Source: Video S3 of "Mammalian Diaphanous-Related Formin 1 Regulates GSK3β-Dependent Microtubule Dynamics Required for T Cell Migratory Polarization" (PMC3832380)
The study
The authors compare T cells from mDia1-/- and wild-type mice, testing what this Rho-regulated cytoskeletal protein does in T cell shape, adhesion, migration and trafficking.

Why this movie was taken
To compare the two genotypes in the same tissue. Naive T cells from each were labelled with a different dye, mixed 1:1 and injected intravenously into C57BL/6 mice. After 24 h, cervical or axillary lymph nodes were removed and imaged at 37°C by two-photon microscopy. Green is CFSE, red is CMTMR; both are whole-cell dyes. The colour key is contradictory: the caption first says wild-type green and mDia1-/- red, but its labelling sentence and the main text say mDia1-/- with CFSE and wild-type with CMTMR. Single panel. Each z-stack covered 256×256 µm, 60 µm deep, 20 planes 3 µm apart. Timing is unsure: the caption says every 20 s for 5 min, the methods every 40 s for 15 min; the file has 91 frames. No clock or scale bar is visible in the first and last frames.

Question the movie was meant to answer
How do T cells with and without mDia1 move within a lymph node, and do they differ?

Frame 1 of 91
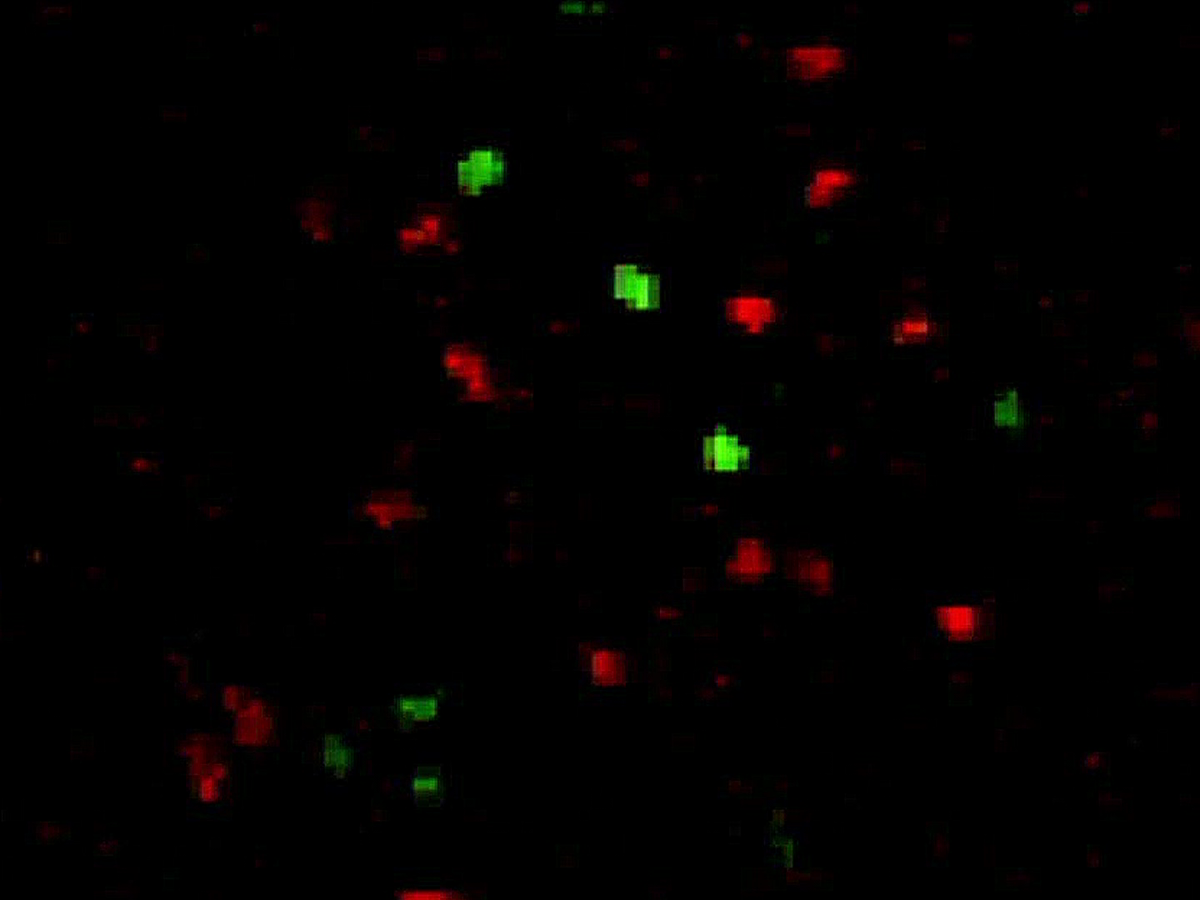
Two populations of naive T cells, one lacking mDia1, share a lymph node packed with unlabelled host lymphocytes and stroma, so the dark space between them is crowded tissue. From other work, naive T cells enter through high endothelial venules and crawl along the fibroblastic reticular network at roughly 10 µm/min, driven by CCR7 ligands and scanning dendritic cells for antigen. Actin assembly pushes the front forward while myosin contraction squeezes the rear. mDia1, released from autoinhibition by Rho-GTP, builds unbranched actin filaments and helps stabilise microtubules, so its loss could weaken polarity, traction or turning. Sharing one node exposes both genotypes to the same cues.

At the start, the labelled cells are scattered and mostly separate, as expected without antigen-driven clustering. Several CMTMR cells are elongated or irregular, suggesting polarised, crawling cells, whereas the brightest CFSE cells look more compact; coarse pixels and viewing angle make this only a hint. CMTMR cells outnumber CFSE cells about two to one despite the 1:1 injection. That could reflect poorer homing or retention of the CFSE population, but one small field cannot establish it. Because the colour key conflicts, I will compare the cells by dye; motility cannot be judged from one frame.

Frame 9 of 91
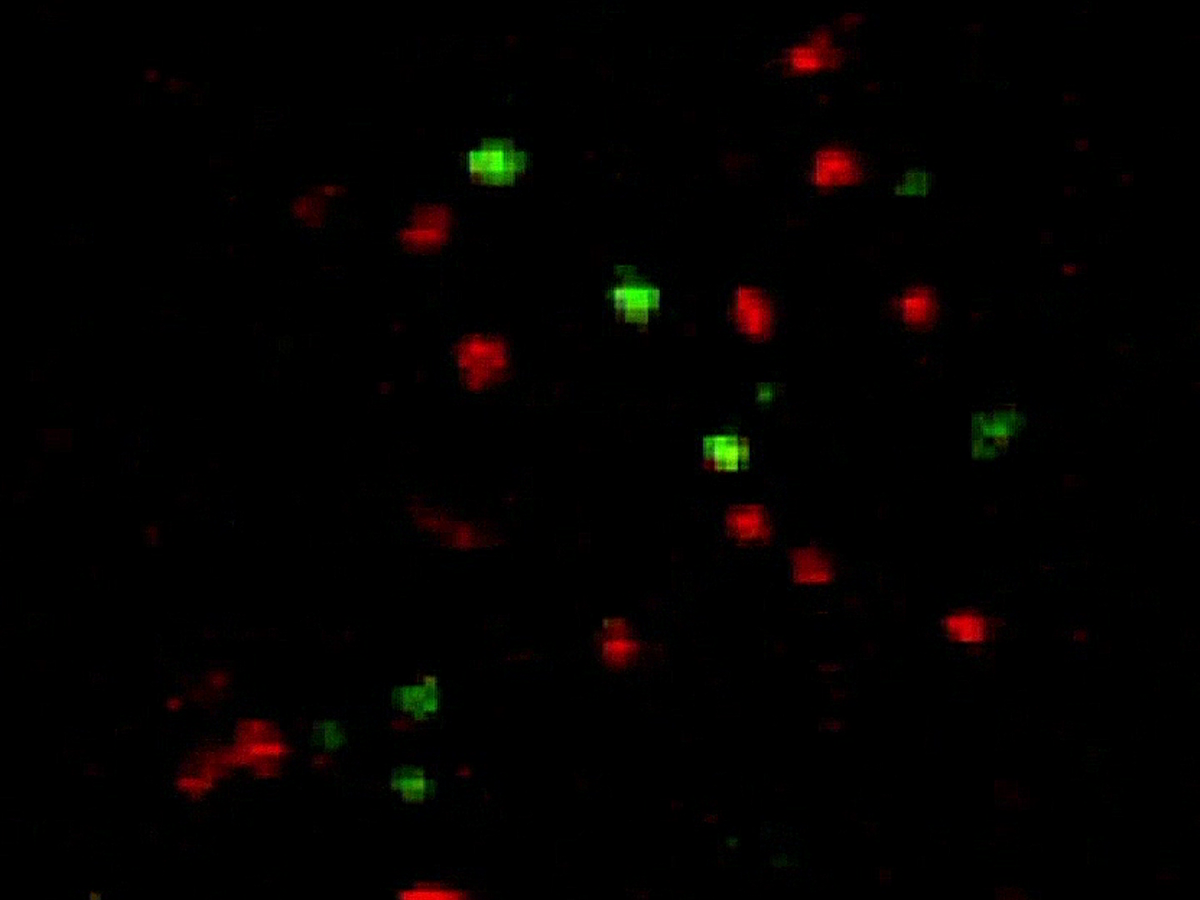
Both populations are crawling, but unevenly. The fastest clear mover is a CMTMR cell left of centre, which travels more than one cell length and draws out into a thin strand along its path, as expected when actin pushes the front through a narrow gap while the rear lags. Another CMTMR cell, just below the stationary central CFSE cell, moves most of a cell length, and the lower-left pair comes into apparent contact. Other CMTMR cells shift less or only change shape.

The traceable CFSE cells move about half a cell length or less. Because neighbours move in different directions while some stay put, whole-tissue drift is unlikely. If the CFSE cells lack mDia1, this would fit weaker traction or polarity, but seven or so cells over a short interval cannot settle it, and the uncertain clock, with in-between frames blended from true time points, rules out reliable speeds.

My earlier shape contrast now looks weak: several irregular CMTMR cells have rounded up. The small CFSE signals that appear probably mark cells entering the imaged depth.

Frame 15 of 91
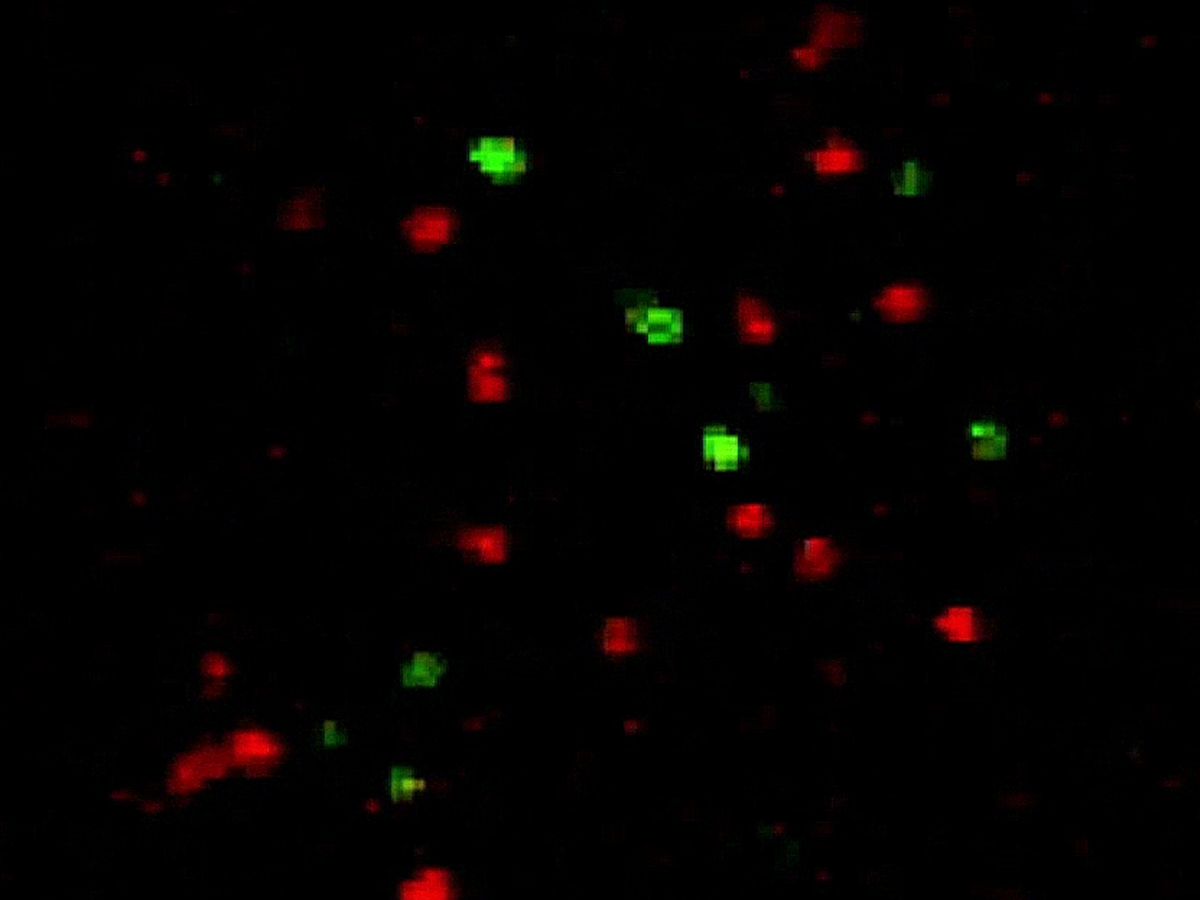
The CFSE population is clearly able to crawl. The CFSE cell above centre moves about two-thirds of a cell length toward its CMTMR neighbour, and one of the lower-left CFSE cells advances about half a length. The faint trailing patch behind the first is probably blending between time points rather than a stretched rear. The brightest CFSE cells, at the centre and near the top, stay almost in place.

Left of centre, the stretched CMTMR cell becomes compact near the leading end of its strand. That fits its rear being pulled in after the front has passed a tight spot, probably by myosin contraction, although the cell tilting in depth could look similar. Most other CMTMR cells shift less than half a length, and the lower-left pair stays in apparent contact.

The dye-linked difference suggested earlier is therefore weaker here: both populations contain movers and near-stationary cells. If CFSE marks mDia1 loss, these cells retain some motility, perhaps through Arp2/3 or other formins.

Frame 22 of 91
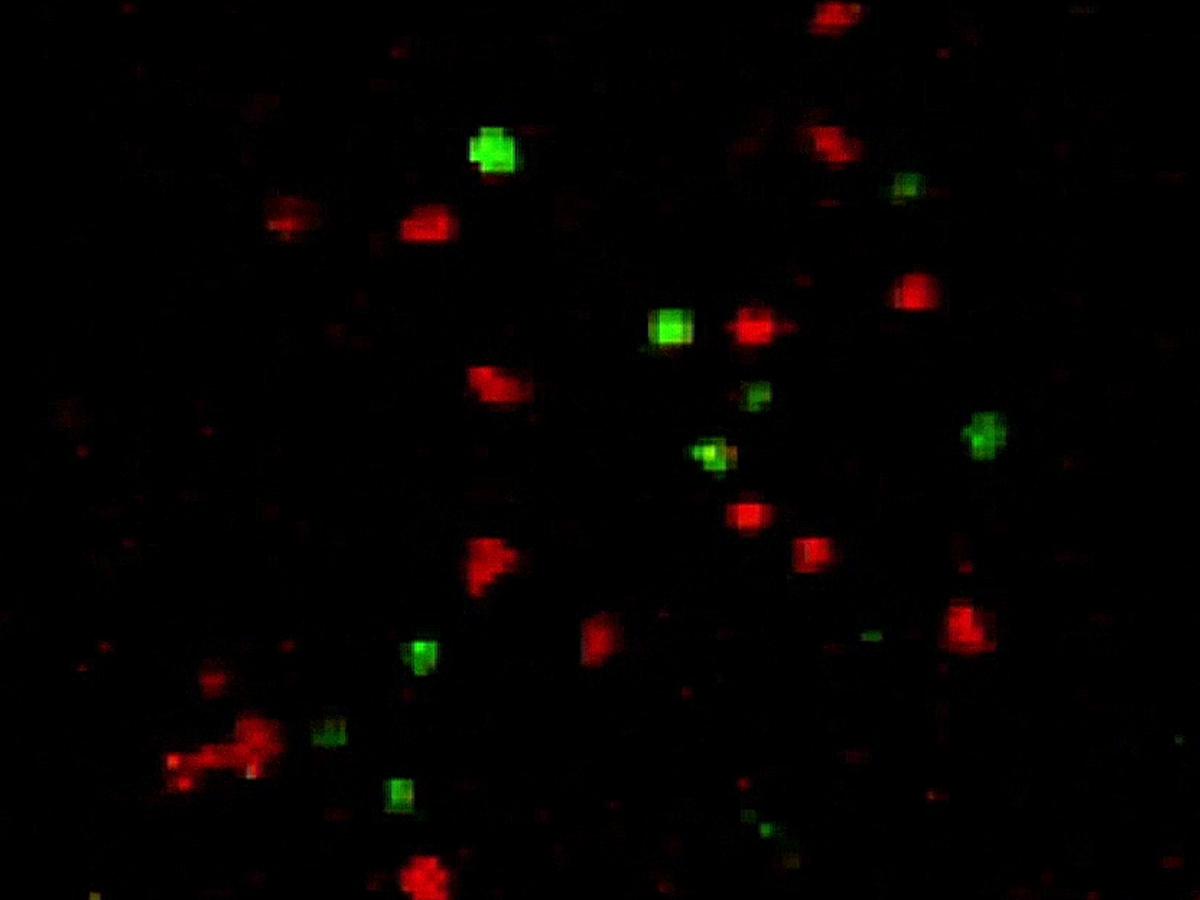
Most labelled cells in both populations are now probing and reshaping more than travelling, which fits the stop-and-go crawling known for naive T cells in lymph nodes. Left of centre, two CMTMR cells change outline with little displacement: the upper one stretches toward the middle of the field and the lower one becomes wedge-shaped. This is probably actin-driven extension of a new front before the cell body commits, though tilting in depth could contribute. A third CMTMR cell, below them, shifts by almost half a cell length.

In the lower-left pair, the outer CMTMR cell narrows to a strand with a forked end, still joined to its neighbour. It may be squeezing through a gap, or the two signals may belong to one stretched cell.

The CFSE cell above centre slows and becomes compact as its trailing patch disappears, which supports blending. The central CFSE cell shrinks and shows a small lateral bulge, so it may be changing depth or shape. CFSE displacements stay below half a cell length, but most CMTMR cells move no farther, so no genotype difference emerges here.

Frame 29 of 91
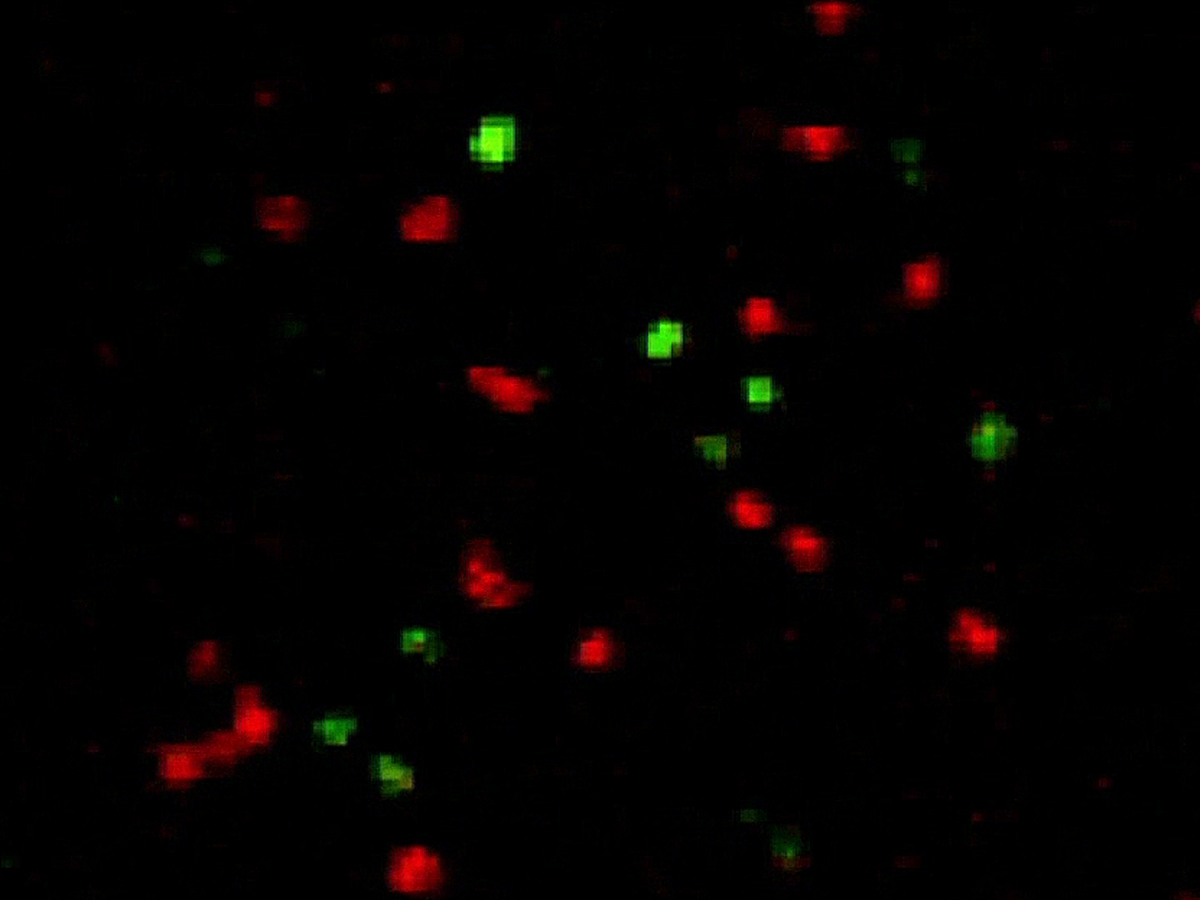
Repolarisation dominates here, with little net travel in either population. Left of centre, the upper CMTMR cell keeps its rear in place while its front extends further toward the middle of the field, supporting protrusion before body movement. The lower one loses its wedge, becomes compact, then pushes out on a different side. That sequence suggests retraction of one protrusion and actin assembly at a new front, the kind of turn that lets a naive T cell sample another path.

In the lower-left pair, the forked outer end gathers into a compact body joined to its neighbour by a thin bridge. Two touching cells now seem likelier than one stretched cell, although one cell squeezed at its middle remains possible.

The central CFSE cell dims almost in place while the one beside it brightens, probably because they move in depth in different ways; bleaching would not brighten one. A lower-left CFSE cell shifts about half a cell length, as far as most CMTMR cells or farther, so no genotype difference emerges.

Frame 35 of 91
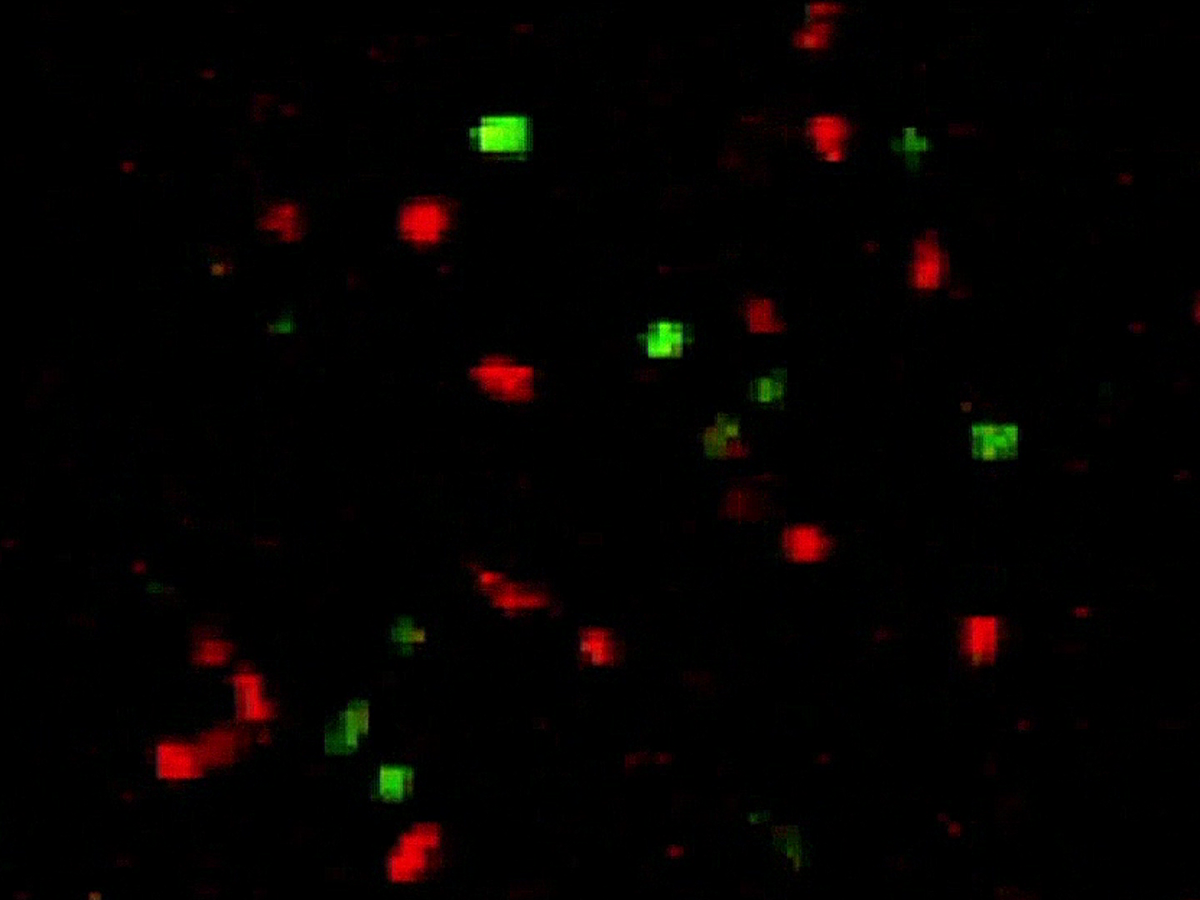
Naive T cells of both dyes keep reorienting and make only short advances. Left of centre, the lower CMTMR cell draws out from a compact body into an oblique strand and moves about half a cell length along the side where it had just protruded, while a thin rear lags. This supports the new-front reading: actin advances the leading side before myosin probably pulls in the rear. The upper CMTMR cell instead shortens from its extended end with little net travel, so that protrusion did not lead to body movement as I had suggested; it was probably a probe.

In the lower-left pair, the bridge dims and stays with the outer cell as its neighbour draws away, favouring two touching cells.

Below centre, one CMTMR cell fades progressively while its close neighbour stays bright, so it is probably leaving the imaged depth rather than bleaching. One CFSE cell near the centre also dims. A lower-left CFSE cell elongates, showing that this population can also change shape; no clear genotype difference emerges.

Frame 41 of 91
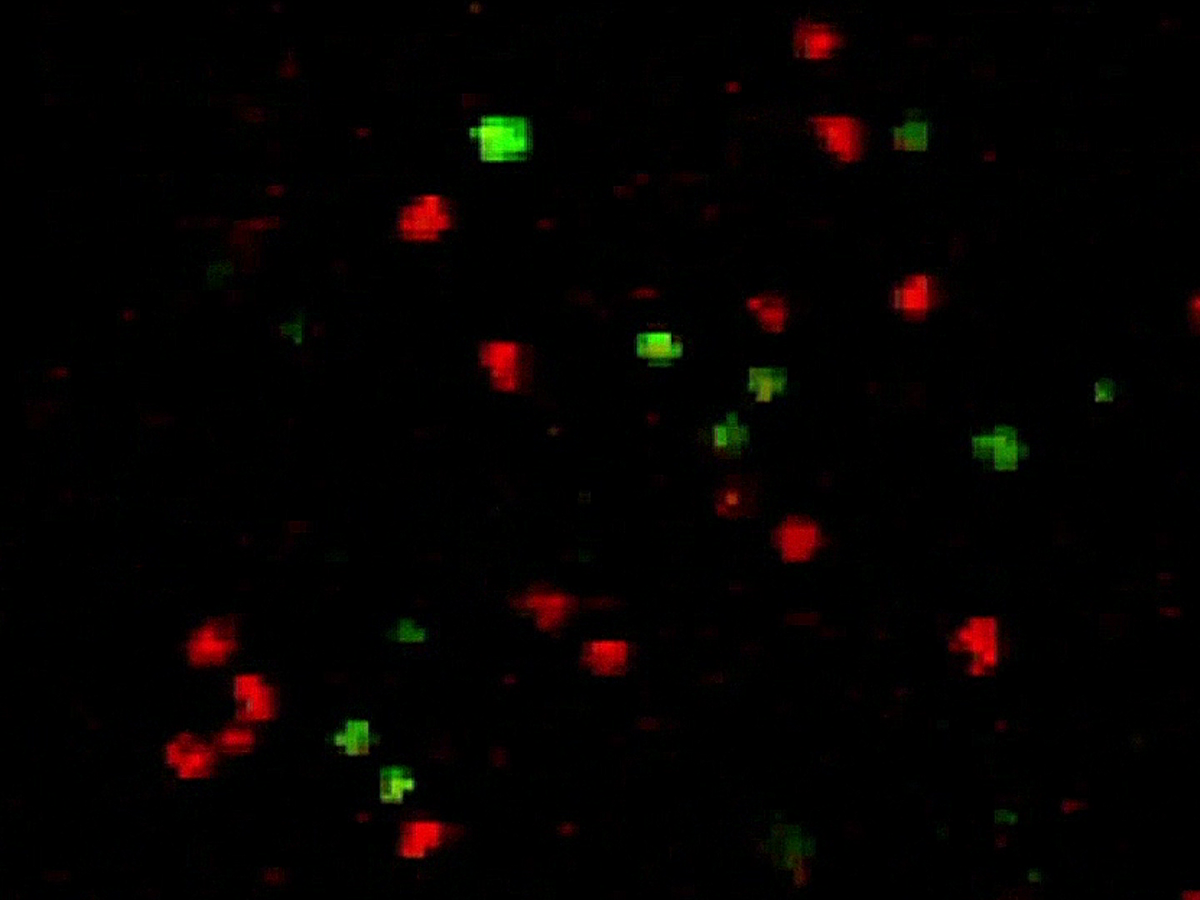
Crawling resumes in a few CMTMR cells, with the trailing end catching up with the front. The cell left of centre that had stretched into an oblique strand moves on by more than half a cell length and gathers into a compact wedge as its thin rear disappears. This supports rear retraction after the front advanced, probably by myosin contraction. Right of centre, another CMTMR cell advances by a similar distance and ends rounded; its brief stretching could be real or blending between time points.

Traceable CFSE cells move less, about a quarter of a cell length, and mainly reshape: the elongated lower-left cell becomes compact and the right-hand one grows lobes. That gap in travel agrees with the early frames, but most CMTMR cells also stay put, so it remains a hint.

An upper-left CMTMR cell fades while one at lower left brightens, probably exchanging depth. The lower-left bridge is now a small distinct body, so a third, partly imaged cell is possible.

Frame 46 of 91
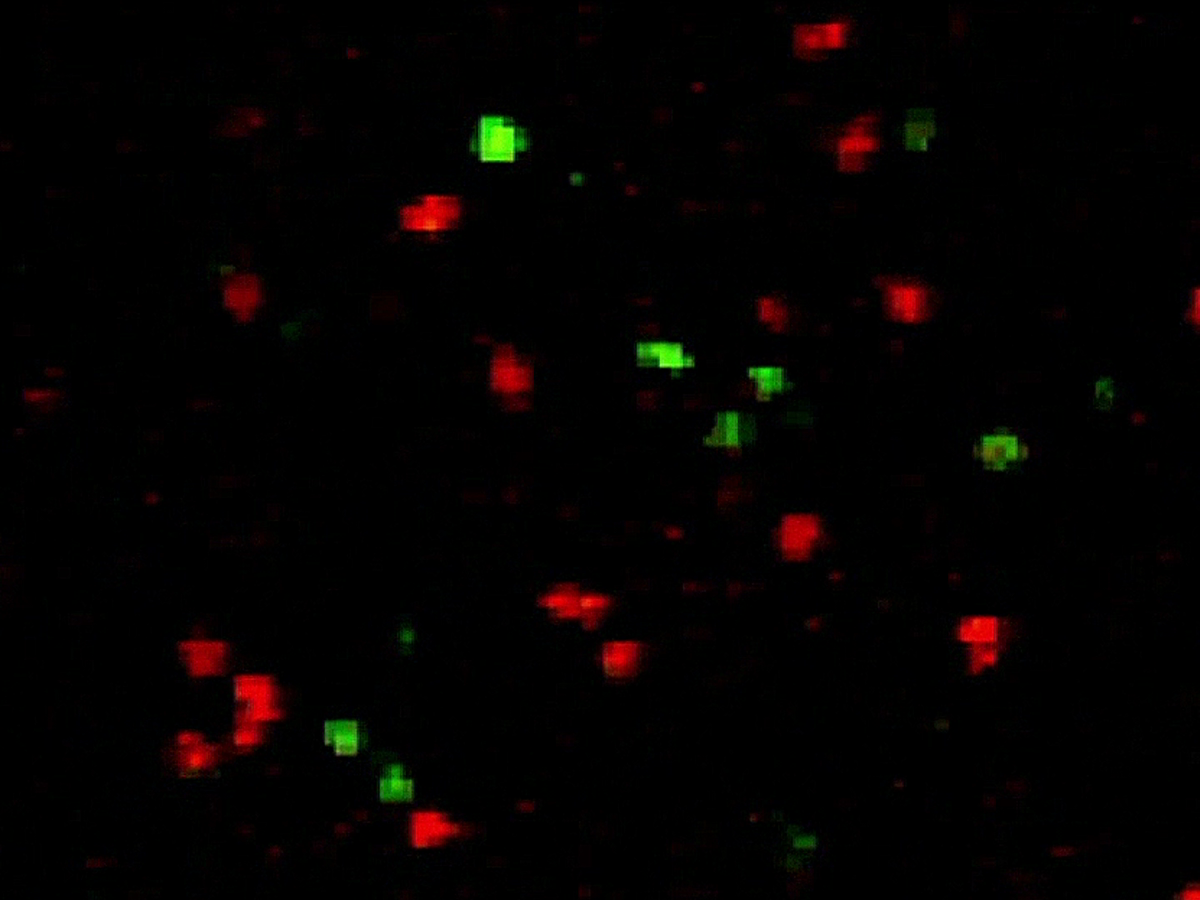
The CMTMR cell that has crawled from left of centre since the opening frames, now below centre, advances front-first. At the start it holds a thin process ahead of its body, toward the middle of the node; the process then thickens and the body follows by nearly half a cell length. This time the probe does lead to travel, as expected if actin secures a path before contraction brings up the rear and nucleus. Its net course so far is about five cell lengths, broken by one turn, so the cell keeps its polarity far better than its neighbours.

Most other cells of both dyes shift a quarter length or less. The CFSE cell that began above centre and has crept toward the middle stretches sideways and brightens with only about a third of a length of travel, so this population can elongate without committing to travel. That keeps the gap between dyes a hint.

At lower left, the small body joins the upper neighbour and separates from the outer cell, so my assignment of it to the outer cell now looks doubtful; it may be the neighbour's trailing process or a third cell. On the left, a CMTMR cell brightens more than a cell length beyond the one that faded at upper left, with dim signal linking the two places, so this is probably the same cell crossing a dim stretch or changing depth. The CMTMR cell just below the small CFSE group stays faint.

